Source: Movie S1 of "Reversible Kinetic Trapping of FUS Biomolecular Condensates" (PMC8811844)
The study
The authors work in vitro, without cells, with the purified low-complexity domain of the protein FUS (FUS LC, residues 1-163), a disordered protein region that can separate from solution into protein-rich condensates. They ask how the temperature at which condensates form affects their properties.

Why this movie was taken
It follows a FUS LC sample directly under the microscope on a temperature-controlled stage held at about 4 °C, after dilution into buffer. In the paper's standard preparation, protein stock at pH 11 is diluted to 200 µM in cold phosphate buffer at pH 7.4; the concentration for this movie is not stated in the material available. It is a single greyscale panel, apparently transmitted light (brightfield), with no fluorescent marker mentioned. The printed clock, apparently minutes:seconds:hundredths, reads 05:00:00 in the first frame and 10:19:22 in the last usable one; the legend gives 5 to 16 min after dilution. Many frames are repeats. Scale bar 10 µm.

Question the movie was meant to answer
What happens in the protein solution during the minutes after dilution in the cold, and how do any bodies seen there behave over time?

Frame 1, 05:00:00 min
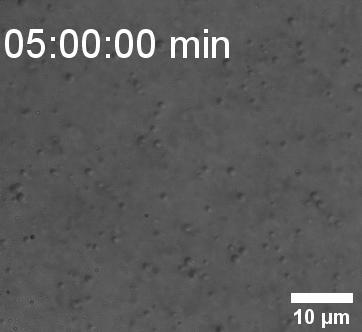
The system is one purified protein in buffer. FUS LC is a disordered chain rich in glutamine, glycine, serine and tyrosine, with almost no charged residues at neutral pH. In stock at pH 11, many tyrosines are probably deprotonated, so the chains repel one another and stay dissolved. Dilution to pH 7.4, as in the standard preparation, would remove that charge and let tyrosines and polar side chains form many weak, short-lived contacts. Other work shows that cooling strengthens FUS LC phase separation, so at 4 °C the solution should be deeply supersaturated. The experiment asks whether the resulting condensates behave as liquids, which fuse, round up and grow, or as arrested bodies, which stick without merging.

Five minutes after dilution, the protein has apparently already demixed: numerous bodies, mostly about 1 µm or smaller, are scattered through the field, visible because dense protein refracts light more than the surrounding solution. Such abundant small bodies fit widespread nucleation with limited growth so far. Most stand alone, but some lie in pairs or small clusters with their outlines still separate. These may be touching, about to fuse, or merely overlapping in depth; a still frame cannot distinguish these, nor liquid from gel.

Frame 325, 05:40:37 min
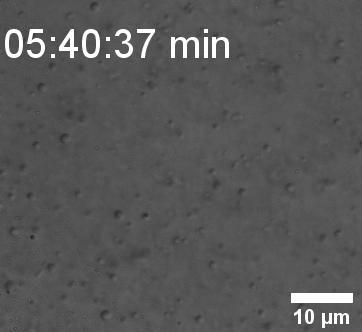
The condensates remain small and free in the solution, and Brownian motion plus a slow flow carry them past one another. Many shift the same way, one by roughly 12 µm in 40 s, while a few dark specks stay fixed; those specks are probably stuck to the glass or lie in the optics, so my earlier count may have included them. The condensates also change spacing and fade in and out of focus, as suspended bodies would. Such wandering brings them close enough to meet.

Several now look slightly larger and rounder, the biggest about 1.5–2 µm, but this is not shown to be growth. The largest round body left of centre is already present by 05:22 as a broad blurred ring and sharpens as it drifts, while its smaller neighbour stays separate; better focus therefore explains it without coalescence or uptake of protein. A tight cluster near the left edge is lost because the flow carries it out of view. Round outlines would fit a liquid, but no merger is resolved, and no extended aggregate network has formed.

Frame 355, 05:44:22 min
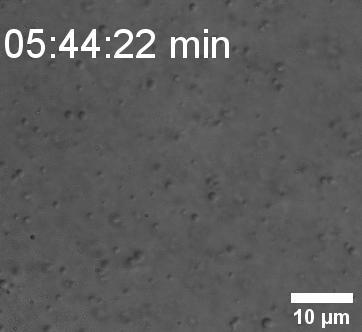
The condensates stay dispersed and separate: over these four seconds no merger is resolved, and proximity alone has not joined them. Two neighbours, blurred at first, become sharp within about a second and then jiggle side by side, their centres roughly 2 µm apart, to the end. A small gap still seems to separate them, so this does not test whether touching surfaces would fuse. Brownian motion readily explains the jiggling, and the sideways flow now looks weak.

Over the same first second, the large round body just beside this pair fades into a blurred ring while other groups become clearer, including a compact cluster near mid-field. So many bodies changing together suggests a shift of focal plane or bulk vertical movement; micrometre-sized droplets would settle too slowly. Focus is therefore the main influence on apparent size and number here. The cluster's members keep distinct outlines, which could reflect slow fusion, sticking without merging, or stacking in depth.

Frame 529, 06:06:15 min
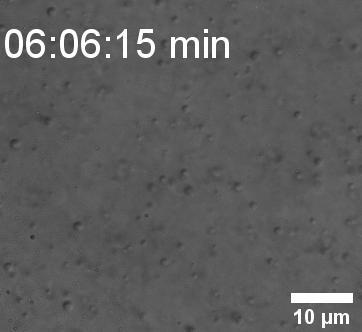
The condensates keep meeting and parting without visibly joining, so over these 22 s encounters lead neither to resolved fusion nor to lasting adhesion. The jiggling pair closes from about 2 µm to 1.7 µm between centres, looking almost in contact, then opens to about 3 µm; one member blurs from view while the other stays sharp a few seconds longer. Its disappearance is therefore loss of focus, not coalescence. Without depth information, the two may never have touched.

The compact mid-field cluster also appears to loosen, first into a short row and then into several bodies 2–4 µm apart, although individual identities are uncertain between views. This weakens my earlier suggestion that its members were stuck. Brownian motion of micrometre-sized bodies in cold buffer is fast enough for such separations, on top of a shared drift of roughly 0.3 µm/s. The condensates remain mostly round and about 1–1.5 µm, with no clear growth or developing network, which leaves liquid versus gel undecided.

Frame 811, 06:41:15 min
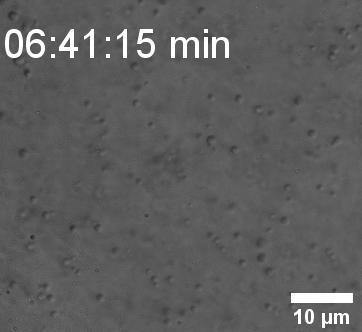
The condensates keep close company for many seconds here without visibly fusing, but nothing shows that they are bound. Two larger bodies drift together about 2.2–2.9 µm apart for some 16 s, then part to 3.2–3.7 µm as they blur out of focus. A second pair stays between about 1.9 and 2.9 µm apart for 19 s, its axis turning slightly, and by the end a third body lies beside it, forming a short, separate-looking row.

Their spacing exceeds the bodies' apparent diameters, so a visible gap remains. It also fits slow diffusion: by the printed clock, the suspended condensates spread with a coefficient near 0.02 µm²/s, several times slower than I would expect for free spheres of this size in cold water. A more viscous surrounding or an unreliable time or length scale could explain that. At this pace, neighbours carried at about 0.3 µm/s by the same flow can stay together for tens of seconds without adhesion. Surface contact, needed to test fusion, remains unproven.

The largest condensates are still about 1.5–2 µm, so neither growth nor a network is evident over these 35 s.

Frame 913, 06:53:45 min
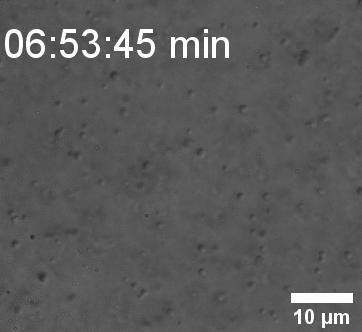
One pair of condensates now gives the best hint so far of coalescence, though it is not conclusive. In the lower-left part of the field, two close bodies become a lobed body by 06:45, still look lobed at 06:50, and form a single compact round one, roughly 1.6 µm across, from about 06:51. Surface tension pulling two viscous droplets into one would do this, but so would one partner slipping behind the other or out of focus. A large body near mid-field does not absorb its small neighbour: the two, 1.6–2 µm apart at 06:43–06:46, separate to about 3.2 µm by 06:48 as the neighbour blurs. Those two were close without lasting attachment.

Other close bodies do not round up. An irregular cluster at the upper right travels nearly 5 µm with the common drift and keeps an uneven outline throughout, which favours slow fusion or weak adhesion, though stacking in depth remains possible. The mid-field body and its other, larger neighbour close from about 4 to 2.5–3 µm without joining. Overall size and dispersion are otherwise little changed.

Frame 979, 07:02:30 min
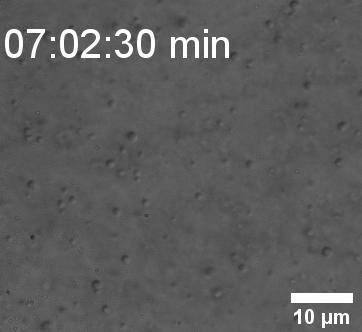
Droplets that drop out of view are mostly leaving the focal layer rather than merging or dissolving. Many blur within two seconds, reappear in nearly the same arrangement about 2.5 s later, then vanish together as another set sharpens. Reversible, field-wide changes like this point to shifting focus, so the larger condensates now visible need not have grown. A bottom-right body that loses its partner, about 2 µm away, in little over a second is equally ambiguous.

The compact body at lower left, my earlier coalescence candidate, blurs and returns briefly at 06:58, still single, which modestly supports a completed merger but could also be an end-on view. A close doublet at the right travels about 3 µm with the flow, its centres wavering between about 1.1 and 1.8 µm apart. Such company, with a changing gap, favours a loose contact over a rigid bond, unless the two merely overlap in depth. The mid-field pair also stays 2.5–3 µm apart for as long as it is visible. Liquid versus gel remains unresolved.

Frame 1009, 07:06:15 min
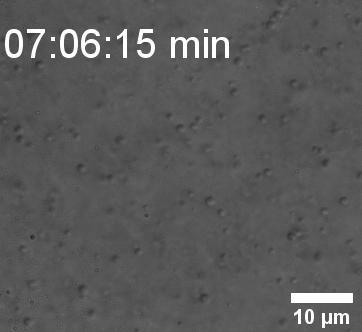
The condensates remain separate while a somewhat faster flow, roughly 0.5 µm/s, carries them along; several bodies shift 2–2.5 µm past fixed specks. No merger is resolved. A trio near the left edge, with nearest centres about 1.3–2 µm apart, blurs and sharpens again with much the same arrangement. Shared flow alone could keep it together for four seconds, so the trio shows only that close company has not led to fusion.

Irregular groups give a stronger hint of sticking. At the upper right, several bodies become visible in an oblique row about 4–5 µm long, and farther down the right side a lumpy cluster sharpens as it drifts. Distinct lobes would fit weak adhesion with slow or blocked fusion, but bodies overlapping in depth would look similar. The close doublet I favoured as adherent can no longer be followed with confidence, which weakens that example.

The largest mid-field condensate fades as others sharpen, probably by leaving focus. Neither growth nor dissolution is evident.

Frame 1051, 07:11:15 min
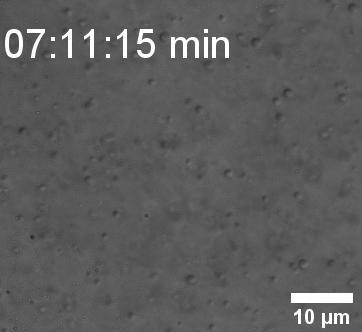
The condensates still drift together without any resolved merger, and some irregular groups now hold together long enough to strengthen the case for weak adhesion. The lumpy cluster down the right side travels nearly 2 µm in about 3 s, and the oblique row at the upper right stays recognisable over the same time. The cluster changes from compact to elongated to curved but does not round up. Weakly stuck droplets that turn or rearrange would look like this, as would separate bodies carried by the same flow at slightly different depths.

Both groups are lost in the final 1–2 s, when much of the field is replaced by other condensates, so a focal shift is more likely than fusion or dissolution. The large mid-field body also appears to lose its neighbour from about 2.4 µm away in under a second, too abruptly to count as coalescence. Three bodies newly sharp at the upper right stay separate, 2–2.5 µm apart. No growth is evident, and liquid versus gel remains open.

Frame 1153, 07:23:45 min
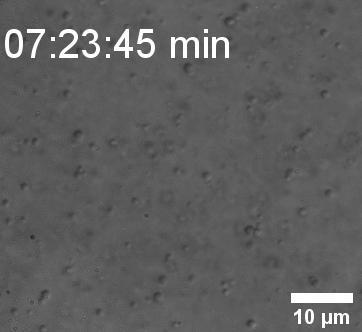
Some condensates look as if they might be merging while others only cluster, but the apparent mergers are weak. Near the upper middle, two blurred parts about 1.5 µm apart come into focus at different moments, so they probably lie at different depths; at 07:13 they look like one lobed body about 2 µm long, and by 07:15–07:17 like a compact one whose outline still turns oval at 07:16. After much of the field is replaced by 07:20, probably through a focal shift, a second lobed body toward the left becomes mostly round within about 2 s, though a trace of a side lobe may remain. Capillary rounding of liquid droplets would look like this, but a partner turning behind or losing focus is at least as likely.

Beside the second candidate, a lumpy clump stays uneven for about 4 s, and a cluster about 3 µm across, right of mid-field, keeps separate lobes for the last 2 s or so. This fits adhesion with slow fusion, though overlap in depth remains possible. Neither overall growth nor an extended network is evident.

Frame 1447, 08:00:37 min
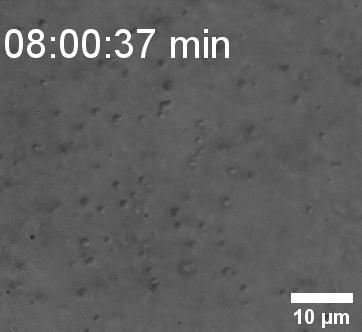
The condensates keep gathering and separating as they drift at roughly 0.4 µm/s, and the best-followed group fails to fuse. In the upper left-centre, two bodies about 1.5 µm apart are approached by a third, making a compact trio with spacings near 2 µm at 07:36. By 07:42 these have widened to 2.2–2.5 µm, and all three still look distinct. Proximity without binding explains this best, though the bodies may lie at different depths. At least one then leaves focus.

The lobed cluster right of mid-field probably opens too: by 07:36 it is a loose column, and later its likely members lie several micrometres apart. That weakens my reading of it as adherent. An irregular group crossing from the upper right changes shape without rounding up. Near its expected path, a bent, lobed body about 2 µm long lies at the end, consistent with slow fusion, sticking or overlap. Sizes remain near 1–2 µm, so after three minutes coarsening is at most slow.

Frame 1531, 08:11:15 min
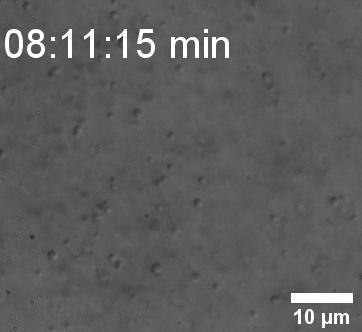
The condensates give a clearer contrast here: one lobed body briefly looks round, while two others stay elongated as they drift. The bent body left of upper centre, about 2 µm long with a small neighbour close below, is still elongated at 08:05, looks round from about 08:06 to 08:08, then shows a short lower extension at 08:08:45 before it blurs. Capillary coalescence should not undo itself, so a lobed group turning, or a partner passing in and out of focus, explains this better.

To its left, a doublet with centres about 1–1.3 µm apart travels roughly 5 µm from 08:02:30 without rounding, and a third body lies beside it at the end. An elongated body farther right likewise keeps its shape for about 9 s, even through blurring. Such persistence strengthens the case for adhesion with slow fusion, though overlap in depth is not excluded.

The large round body at lower centre was already present as a defocused ring, so its sharpening is not growth.

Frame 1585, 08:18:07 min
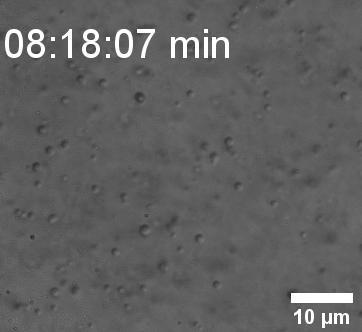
The condensates again show how turning can pass for merging. The body left of upper centre that had looked round sharpens at 08:12:30 with a smaller lobe about 1.4 µm from its centre. Over the next two seconds the lobe swings from its lower left to directly below, still distinct, before both fade out of focus. The partner had probably been hidden or defocused, unless it is a new arrival. The pair fits weak adhesion, though the two could lie at different depths.

Just above, a blurred body sharpens into two side-by-side lobes by 08:15, then looks round and single, about 1.8 µm across, from 08:16:52. Liquid coalescence could do this, but so could a doublet turning end-on.

Many bodies sharpen together from 08:14, so their greater number reflects the focal plane rather than new nucleation. Near the upper middle, a loose group rearranges without fusing.

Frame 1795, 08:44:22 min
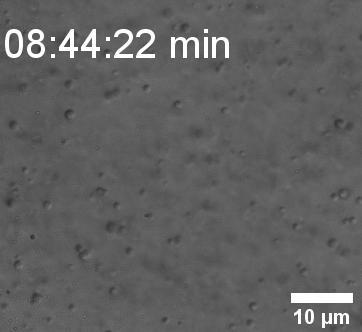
The best-followed condensate pair stays stuck without fusing while it drifts and tumbles. The body left of upper centre that looked round and single at 08:18 opens into two lobes side by side by 08:19:30 and keeps them, about 1.3 µm apart, through 08:25. Followed continuously, it looks compact for only about a second near 08:31 and is clearly elongated again by 08:32:30, on a changing axis, up to 08:44. The round views were therefore probably a doublet seen nearly end-on, not a merged droplet.

Rotational Brownian motion would turn such a doublet in this way. A lobed or elongated body persisting for about 25 s suggests adhesion with fusion slow or blocked, more like a viscous or gel-like material than a freely flowing liquid. Two bodies merely overlapping in depth would be expected to drift apart over that time, though this is not excluded.

The large condensate below left of centre also gains a visible side companion and does not absorb it. The large round body left of the doublet sharpens from an existing blurred ring, so it has not grown.

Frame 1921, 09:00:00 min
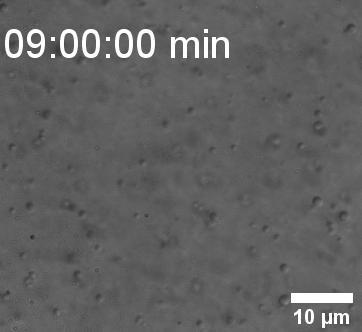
The condensates still meet without a proven merger, and the best-followed encounter shows the bond, if any, to be loose. Beneath the large round body at the upper left, two small ones stay together for over 10 s while drifting, their axis swinging. Their centres close from nearly 2 µm to roughly 1 µm, read as one compact body near 08:56, then separate again to about 1.6 µm by 09:00. This suggests Brownian rearrangement or turning of neighbours more than a rigid bond, and shows again that a briefly round body need not have fused.

At lower left, a large condensate and a smaller one almost overlap at 08:45, and the large one then looks round, about 1.8 µm across. The smaller one remains beside it as a blur until about 08:50, so the pair shifted in depth rather than coalescing.

An irregular cluster near mid-field drifts for the last 5 s without rounding up, consistent with slow fusion, weak adhesion or overlap. The earlier tumbling doublet leaves focus still elongated, ending that test. The large round body drifts nearly 4 µm without clear growth, so coarsening remains slow.

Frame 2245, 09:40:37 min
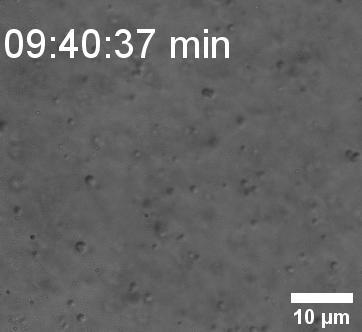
One condensate now gives the clearest candidate for a completed merger, while other groups stay unfused. At lower left, a round body about 1.8 µm across carries a small companion from about 09:16 to 09:35, through roughly 5 µm of drift, the companion swinging around its rim about 1.3 µm away. The lobe then shrinks into the outline, and the body looks round from about 09:36 to 09:40. Slow coalescence would do this after some 20 s of contact, but so would the companion turning in front of or behind its host. Full-length FUS droplets at room temperature relax in about 0.2 s per micrometre when pressed together (PMC6406554), so either reading implies much slower fusion here, if the two were truly touching.

Right of mid-field, a cluster travels about 7 µm from 09:13 to 09:40, rearranging from two visible bodies to about three, with neighbours roughly 1–1.5 µm apart. Weak adhesion without capillary rounding for about 27 s is likely, although it blurs around 09:25. A two-lobed body near the upper middle also stays double from 09:32 to 09:40, even when it looks compact at 09:37:30.

Drift averages roughly 0.3 µm/s, and the largest bodies remain about 1.5–2 µm, so rapid growth is not evident.

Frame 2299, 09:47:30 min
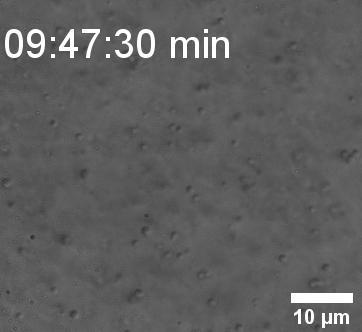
The condensates that were touching or nearly touching at the start stay lobed through these 7 s, and none of the followable groups rounds up. The two-lobed body near the upper middle drifts just over 1 µm, turns its long axis and ends still elongated though blurred, extending its unfused record to about 15 s. A group of about three at the right edge changes outline but keeps its lobes. The cluster right of mid-field also shuffles without compacting, which supports slow or blocked fusion with loose, rearrangeable contacts. Overlap in depth remains possible, but it becomes less likely as several groups behave alike.

The body at lower left that lost its companion shows no separate lobe, which keeps a merger possible, but its outline looks dented from about 09:42, so the companion may lie across it.

Drift is uneven: that body moves roughly 3 µm, while the right-hand groups move less than 1 µm. Stickiness is therefore harder to dismiss as one uniform flow carrying neighbours together, although locally slow flow would still help.

In the last second or so, many bodies blur as others sharpen, including a doublet with centres about 1 µm apart. This is a focal change, not dissolution or new nucleation.

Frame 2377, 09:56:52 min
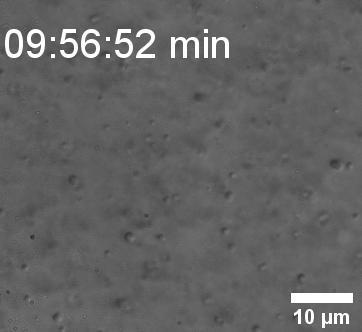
The condensates can part after lying almost in contact, which shows that apparent touching does not always mean bonding. The upper-central doublet sharp at the start has centres about 1 µm apart; these open to roughly 3 µm by 09:51:52, then stay 2–2.7 µm apart as both bodies drift. Brownian motion would separate free or only weakly attracted neighbours in this way. The two may also have merely overlapped in depth, so my statement that overlap was becoming less likely now looks too confident.

The upper-middle doublet behaves differently. It blurs from 09:48 to 09:53, then sharpens and is elongated again at 09:54–09:56, with two lobes at 09:56:15, before looking compact in the last view. It has now stayed unfused for about 24 s. The three-lobed group at the right edge ends as a compact, round body about 2 µm across, with a small separate neighbour about 2.2 µm away; two lobes may have coalesced, but an end-on turn could produce the same appearance.

Other round condensates drift at about 0.3 µm/s without clear growth, so coarsening remains slow.

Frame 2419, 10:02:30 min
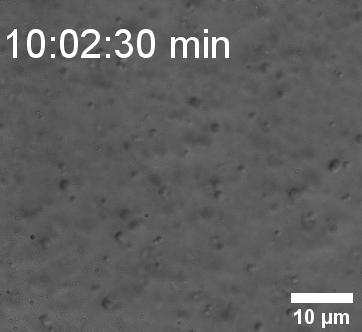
The condensates still yield no proven merger, and the best recent candidate now looks like an unfused group. At the right edge, the body that had become compact and round stays so until about 09:59. By 10:00:37 it is elongated and oblique, and it keeps that uneven outline to the end, its small neighbour still about 2 µm away. This corrects my earlier suggestion that two lobes had coalesced: a doublet was probably turned nearly end-on. A merged liquid droplet should stay round, whereas loosely stuck droplets can tumble back into view, although a new arrival or overlap in depth could mimic this.

That group moves only about 0.3 µm in nearly 6 s, while other bodies, including some nearby, drift roughly 1.5–2.5 µm. It may be weakly attached to the glass, or lie in a slower layer near it.

The larger free condensates at left and below travel at about 0.3 µm/s without clear growth, so coarsening remains slow.

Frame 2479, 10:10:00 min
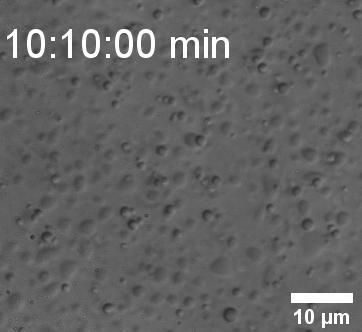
The condensates appear much more abundant as the focus reaches a fuller layer, probably at or near the glass; nucleation would not produce so many sizeable bodies in about 4 s. The illumination also flickers during the change, as if someone were refocusing. Most newly sharp condensates barely move, while a round one at left still drifts about 1.5 µm in the last 5 s. A slow near-wall layer or attachment to glass would explain this. The right-edge group stays put, showing two bright centres near 10:05 before it defocuses.

Neighbours still do not merge. The upper-middle doublet, compact and blurred at 10:02, resolves again into two lobes about 1.2 µm apart at 10:03–10:05, so it has remained unfused for at least 33 s since 09:32. In the crowded layer nearby, a row of three keeps spacings of about 1.2–1.3 µm, and a pair below it stays two-lobed, both for about 5 s. Adhesion or independent attachment to the surface could hold these.

Several faint, almost stationary bodies are 2.5–4 µm across, some with tapered outlines. They may be condensates that settled, wetted the glass and spread, which would imply some fluidity, though defocused clusters are possible. My earlier statements about slow coarsening therefore apply only to the suspended condensates I could follow.

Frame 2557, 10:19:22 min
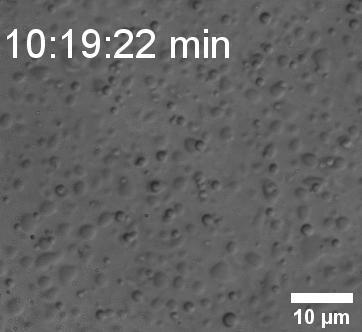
Most condensates here look anchored to the glass, because their layout is preserved while they all shift by nearly the same 0.8 µm in about 9 s, and their individual jitter is about ten times smaller than in suspension. The finest dark specks do not shift, so they probably lie in the optics. The shared shift is probably stage movement, but it is slower than the earlier sideways drift and nearly at right angles to it, so that drift was mostly flow.

On this layer, contact still rarely ends in visible merging. The upper-middle pair stays two-lobed, now for about 14 s, but the row of three beside it opens and disperses, so those bodies were neighbours rather than bonded. Near the centre, a sharp round body overlaps a broader one throughout without merging, though they may lie at different heights. Near mid-field, small bodies end as a beaded chain about 3 µm long. To its left, a lobed group becomes one round body about 2 µm across by 10:14 and remains so. Its bright spot until then suggests a partner at another depth, so coalescence is only possible.

The broad, partly angular bodies also persist, which supports surface-bound material, although wetting itself is not seen. Overall, the cold condensates appear slow to fuse, but liquid versus gel is not settled.

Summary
FUS LC is a disordered, nearly uncharged chain at pH 7.4. Its many weak contacts strengthen on cooling: in other work it phase separates below 20–40 °C, and droplets formed at 4 °C are denser and more viscous than warmer ones (PMC11451737). By 05:00 demixing had already happened: small bodies, mostly about 1 µm, were dispersed through the solution. Until about 10:02 the followed condensates stayed suspended, jiggled by Brownian motion and carried by a flow of roughly 0.2–0.5 µm/s. They met often, but no merger was proven and the largest stayed near 2 µm. Pairs with a visible gap parted much as independent bodies would. Some lobed bodies behaved differently, staying unfused while drifting and tumbling (about 25 s to 08:44; at least 33 s from 09:32 to 10:05). Several apparent mergers proved to be turning or defocus. The clearest candidate is a small companion that disappeared into its host at 09:36 after about 20 s at its rim. From 10:03 to 10:07 the focus moved to a crowded layer, probably at the glass, with round condensates and broader bodies of 2.5–4 µm. Its layout largely held to 10:19, though some neighbours rearranged.

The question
Partly answered. The protein had demixed by the first frame (05:00), so nucleation was missed. Over the next five minutes the suspended condensates drifted, met and sometimes stayed together, with no proven fusion and no consistent growth (06:53, 08:00, 09:40). At 10:19 many condensates probably rest on the glass, some in lobed groups or a beaded chain, with one further possible coalescence. The long-lived doublets favour slow or blocked fusion with adhesion; full-length FUS droplets at room temperature fuse in about 0.2 s per micrometre (PMC6406554). The movie does not distinguish a viscous liquid from a gel, because contact in depth was never proven and focus changed often. The file ends at 10:19, so behaviour up to 16 min is untested.

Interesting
1. Broad, faint, sometimes angular bodies share the surface layer with compact round ones (10:19). They may be condensates that wetted the glass and spread, as protein condensates often do on microscope slides (PMC10586374), implying some fluidity. Confidence is low to moderate, since defocus could contribute. Confocal side views of labelled protein on bare and passivated glass would test this.

2. The surface layer holds larger bodies than the suspension. Larger condensates settle faster, so gravity may remove them and make coarsening look slower than it is; coalescence on the glass could also enlarge them. Confidence is moderate that the populations differ, low on the cause. Imaging the whole depth from dilution, with and without density matching, would separate these.

3. By the printed clock, suspended condensates diffuse at only about 0.02 µm²/s, several times slower than expected for spheres of this size in cold water. A viscous surrounding or an unreliable time or length scale could explain this, and it means that keeping company for 10–20 s is weak evidence of sticking; only the lobed doublets are a fair test. Confidence is moderate in the measurement, low on the cause. Tracer beads in the same buffer would test it, and optical tweezers at 4 °C and room temperature, with FRAP, would measure adhesion, fusion time and internal mobility.

